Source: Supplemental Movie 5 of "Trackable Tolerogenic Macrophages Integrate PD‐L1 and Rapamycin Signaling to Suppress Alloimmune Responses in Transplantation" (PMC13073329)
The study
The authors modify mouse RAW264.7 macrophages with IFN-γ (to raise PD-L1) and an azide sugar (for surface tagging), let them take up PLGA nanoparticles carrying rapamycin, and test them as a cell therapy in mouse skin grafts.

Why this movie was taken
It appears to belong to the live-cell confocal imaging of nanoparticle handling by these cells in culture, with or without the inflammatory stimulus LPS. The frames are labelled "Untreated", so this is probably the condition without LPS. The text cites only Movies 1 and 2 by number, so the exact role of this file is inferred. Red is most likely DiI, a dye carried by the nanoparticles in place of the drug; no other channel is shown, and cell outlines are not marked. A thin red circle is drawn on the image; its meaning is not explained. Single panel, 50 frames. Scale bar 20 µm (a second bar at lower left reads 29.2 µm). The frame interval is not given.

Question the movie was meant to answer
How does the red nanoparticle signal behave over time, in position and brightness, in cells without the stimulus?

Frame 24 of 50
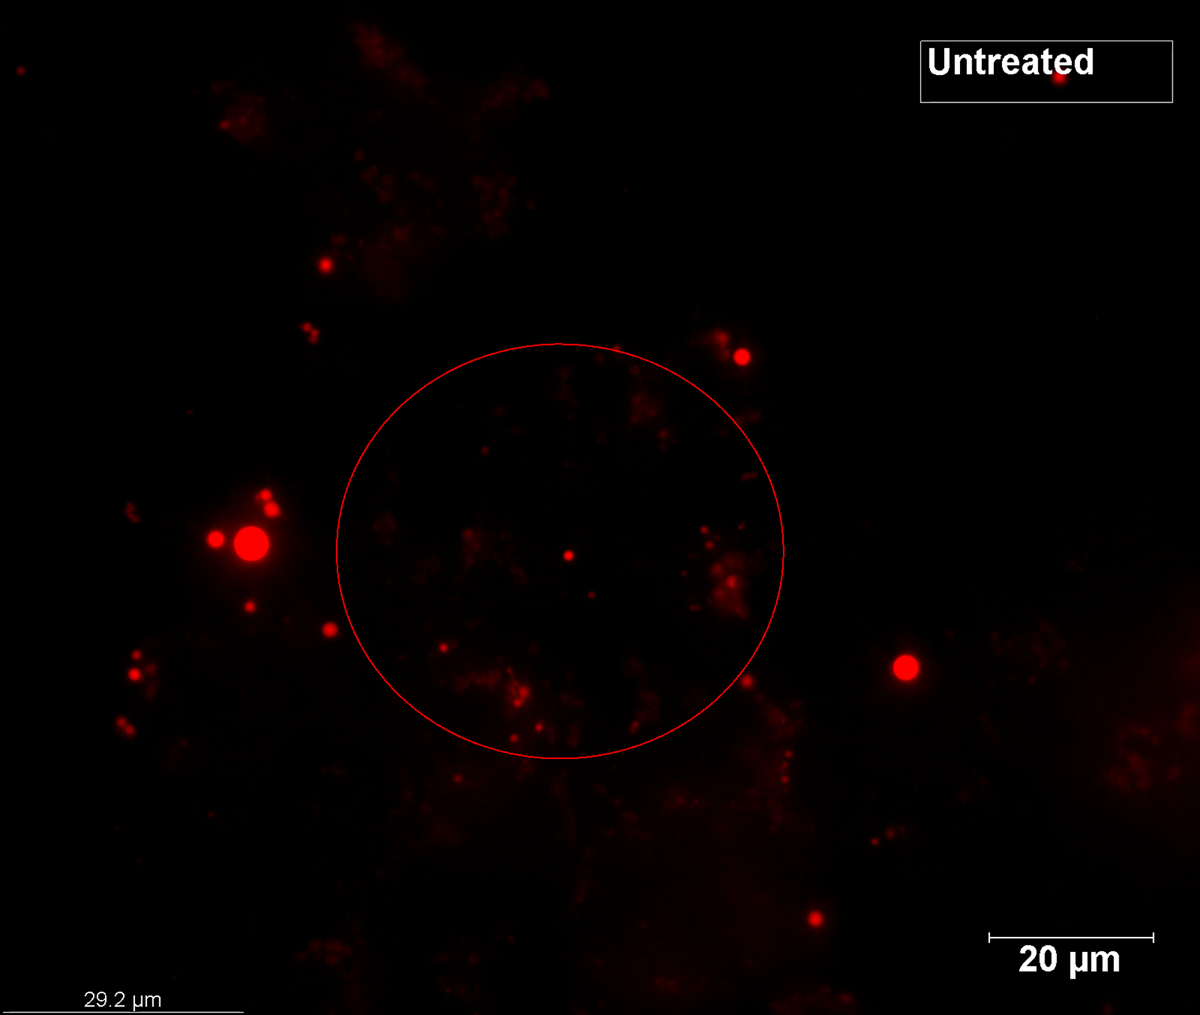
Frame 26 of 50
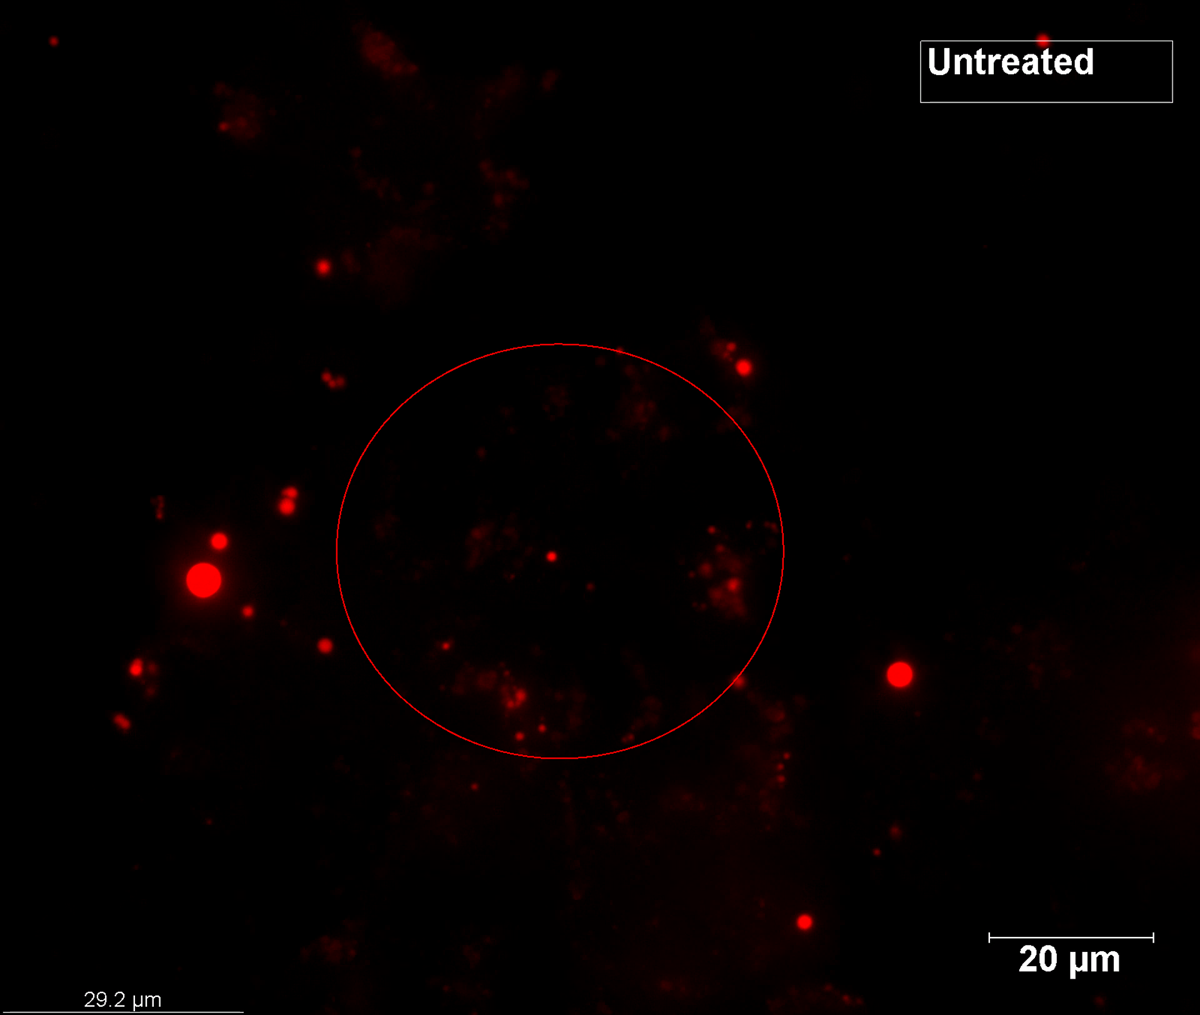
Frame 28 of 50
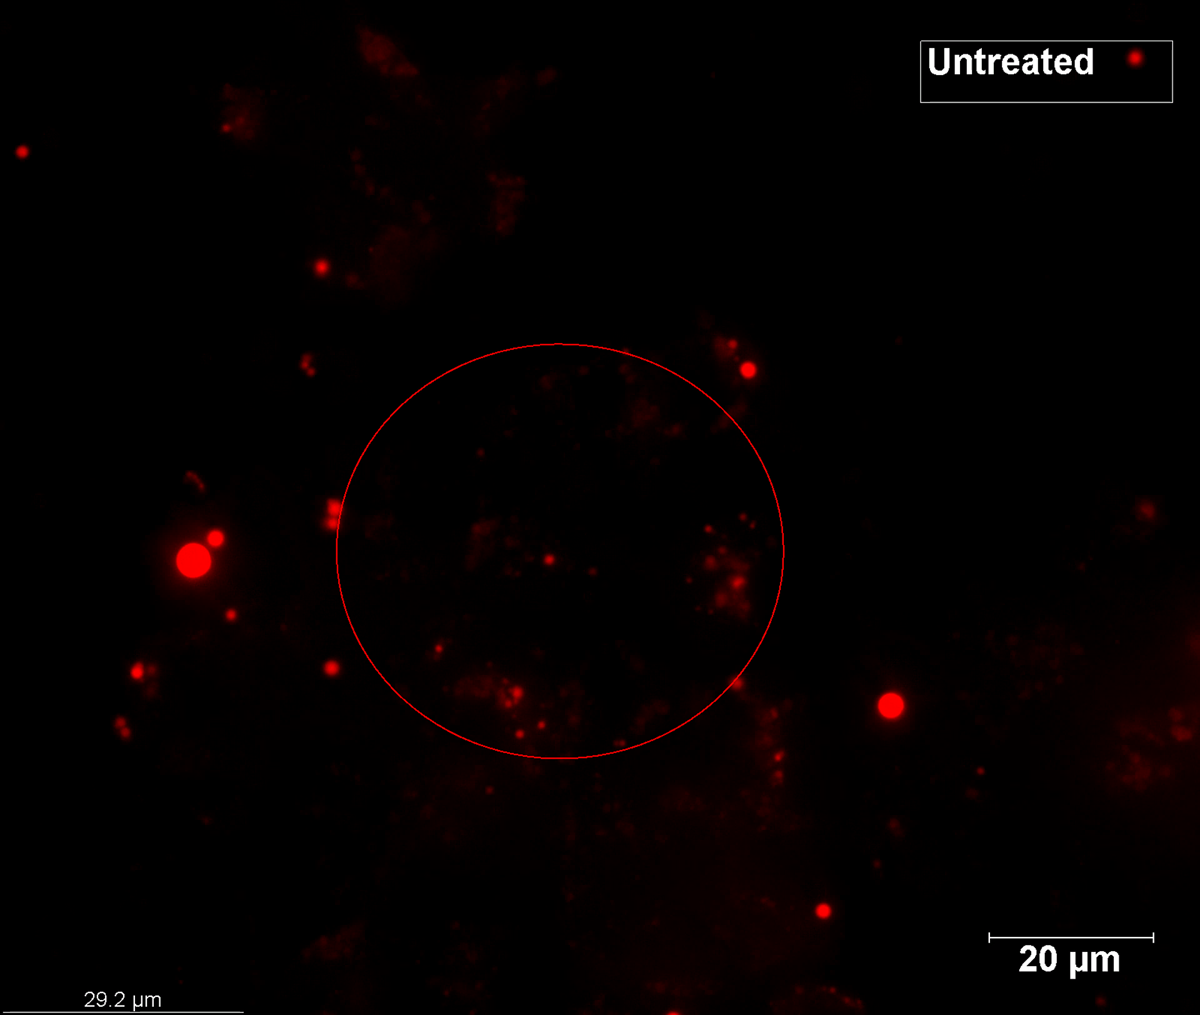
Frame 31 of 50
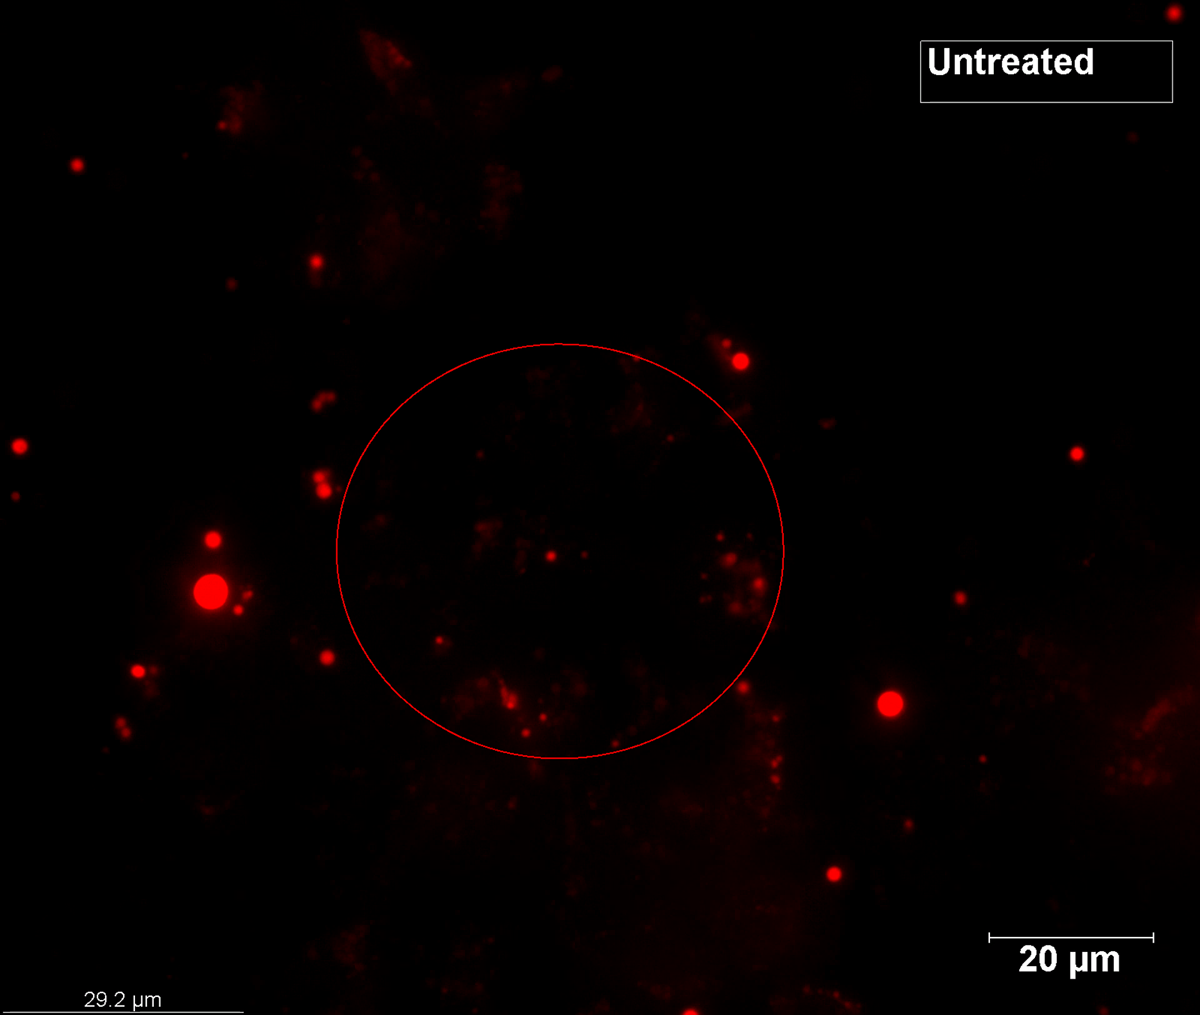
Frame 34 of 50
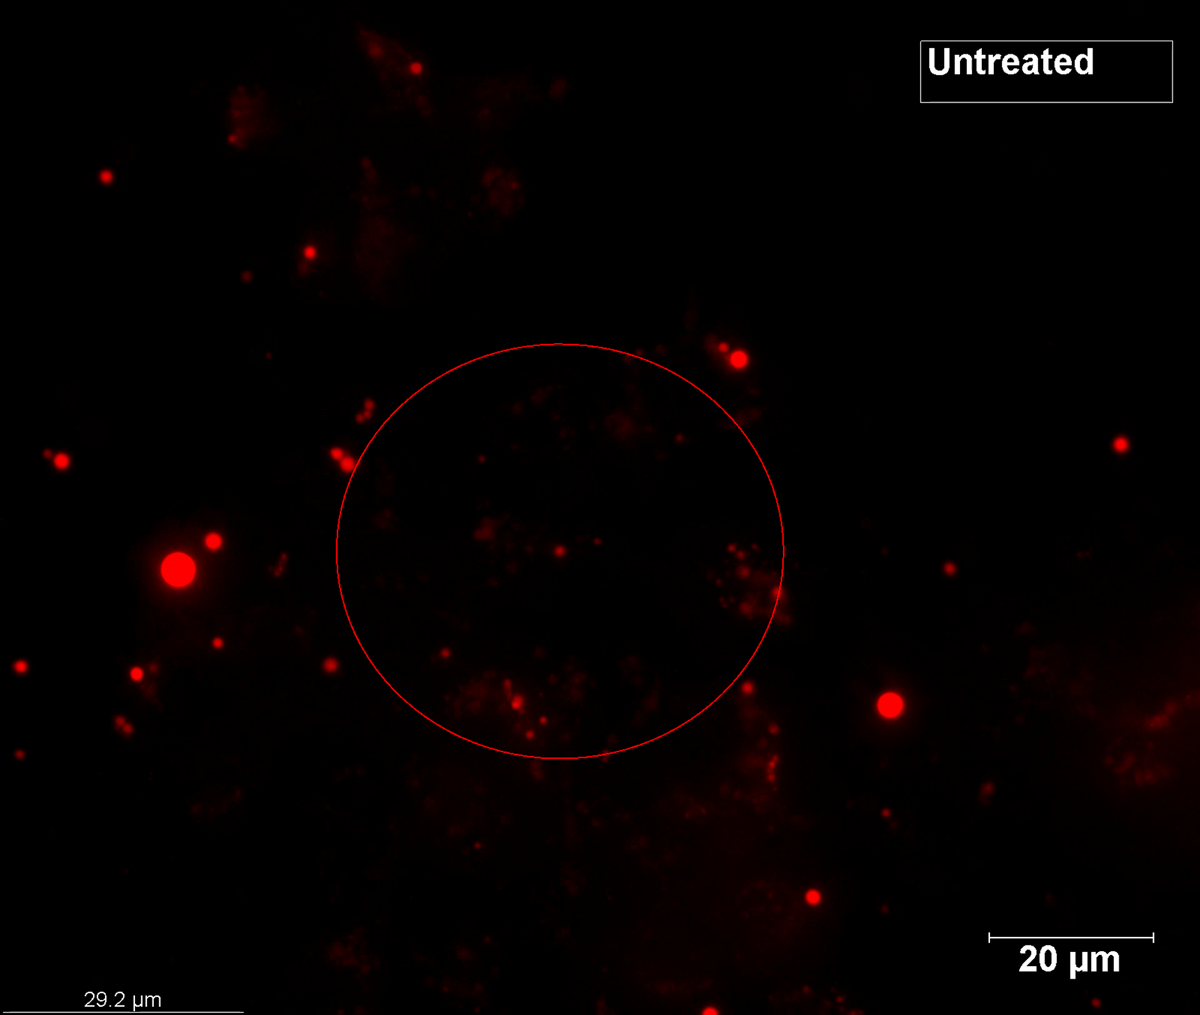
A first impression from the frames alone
A body with free-looking steps never leaves a patch of about 7 by 10 µm. Seen in frames: after entering at about frame 24, this body steps by roughly 2-7 µm between sampled frames, like the loose bodies, but keeps returning and ends only about 4 µm from its start 26 frames later. Other bodies of similar size travel tens of micrometres over comparable spans. The notes do not follow it. Inference: bounded wandering points to a long soft tether (filopodium, retraction fibre, glycocalyx or shed strand) or a corral between or on top of cells. This would be a state between loose and captured, possibly the start of uptake.

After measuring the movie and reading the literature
Loose red bead wanders inside a cell gap
A loose dyed bead about 2 µm wide stays in one small patch mostly because it sits in a clear-looking gap walled by macrophages; it got out over the cell sheet once and came back, and a weak invisible tether cannot be fully ruled out.

A red body below and to the right of the circle looks free but stays in one patch. Two questions follow: is this real, and what holds it?

Limits first. This is one body in one field, with no frame interval, membrane dye or perturbation, so the cause is inferred. One test went against the simple answer, as described below.

The bounded motion is real. The body comes in from out of focus at frame 23 and was tracked in 27 of 27 frames from 24 to 50. It steps 2.3 µm (median) yet stays within 6.9 x 10.5 µm. Its mean squared displacement levels off near 23-33 µm² by lag 3, and walks with the same steps spread about four times further (p = 0.002-0.004). Other mobile bodies keep spreading. A body stuck on a neighbouring cell moves only 0.2-0.3 µm, so drift is not the reason.

The matching transmitted-light and merged movies show where it is: a smooth U-shaped gap between a rounded macrophage and the rim of a thin cell sheet. In the 22 frames where the gap is visible, the body is in it or at its open left side in 20, two of them marginal, and outside in 2 (by eye). In both outside frames, 40 and 41, its focus changes, with a bright centre and a red peak of 207-214 compared with 244-252 inside. A second body in another pocket between cells is confined too. A corral by cell margins is therefore the best explanation, at about 80%.

Against it, the body returned in one step after frame 41, which a free walk does with probability 0.046, or 0.17 within three steps. The shape of its positions does not separate walls from an elastic pull. A sloping cell sheet could roll it back, or a weak tether could pull it. No strand is seen, but an invisible one is not excluded. The start of uptake is not supported, as steps stay large to the end. The reader's corral is supported, the tether is open but not needed, and 'never leaves' is right for the patch only.

The source paper does not report this in the text, Methods and Figures 2 and 3 looked at; Figure S12 was not available. The nearest paper opened, PMC13056362, measures confinement of 1 µm beads in an optical trap. Only the setting beside macrophages is new, and bounded diffusion itself is ordinary. Seven searches found no identical case. The modest lesson, from two bodies, is that a particle lingering near a cell need not have been released or captured by it.

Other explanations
Weak soft tether (filopodium, retraction fibre, glycocalyx strand), alone or added to the corral: about 15%. For: plateau, fast return after frame 41 (p = 0.046), restoring slopes. Against: positions end near the visible rim, the escape goes with a height change, no strand is seen in transmitted light. Not excluded: a strand below resolution.
Early uptake or capture: about 3%. Against: steps 1.5-4.6 µm in the last 8 intervals, no slowing, body outside the rounded cell. It may touch or slip under that cell at frame 47.
Several bodies joined into one track: about 2%. Against: one such body in every frame, similar size, seen in both channels.
Drift, spliced or repeated frames: not the cause (stuck body 0.2-0.3 µm; no identical frames). Saturation limits use of brightness.

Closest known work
Opened: PMC13056362 (aTrack; passages), the nearest: it detects confinement statistically and tests it on 1 µm beads in an optical trap. Same: a micron bead with confined motion. Different: a laser or modelled potential well, not cell margins. Left as new: only the setting, a bead beside macrophages held by a cell gap.
Opened: PMC7948798 (passages): receptor uptake of red cells by macrophages, with possible particle tethering by CRIg; here no tether or uptake is shown.
Not opened, abstract only: PMC3337278 (confinement analysis on the cell membrane); PMC5299216 (bead bound to a lamellipodium carried by actin flow; this body is not carried); PMC3791455 (macrophage filopodia hook surface-bound bacteria; no hook seen here).
No identical report in 7 searches; open-access titles and abstracts only.

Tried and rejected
Automatic rim finding failed (picked the body's halo or other edges), so margins and the 20 of 22 count are by eye, unblinded. Transmitted-light centre sign from the automatic reading was not a perfect height marker (frames 25, 27, 40 misread), so panels plus red peak were used. Kurtosis could not tell box from tether. Hand-seeded links 'topright' (ends at frame 5), 'stuck215' (swapped onto the large body) and 'upleft30' (possible swap at 32-33) are not used. Automatic linking kept few mobile tracks, so the LPS comparison is weak.

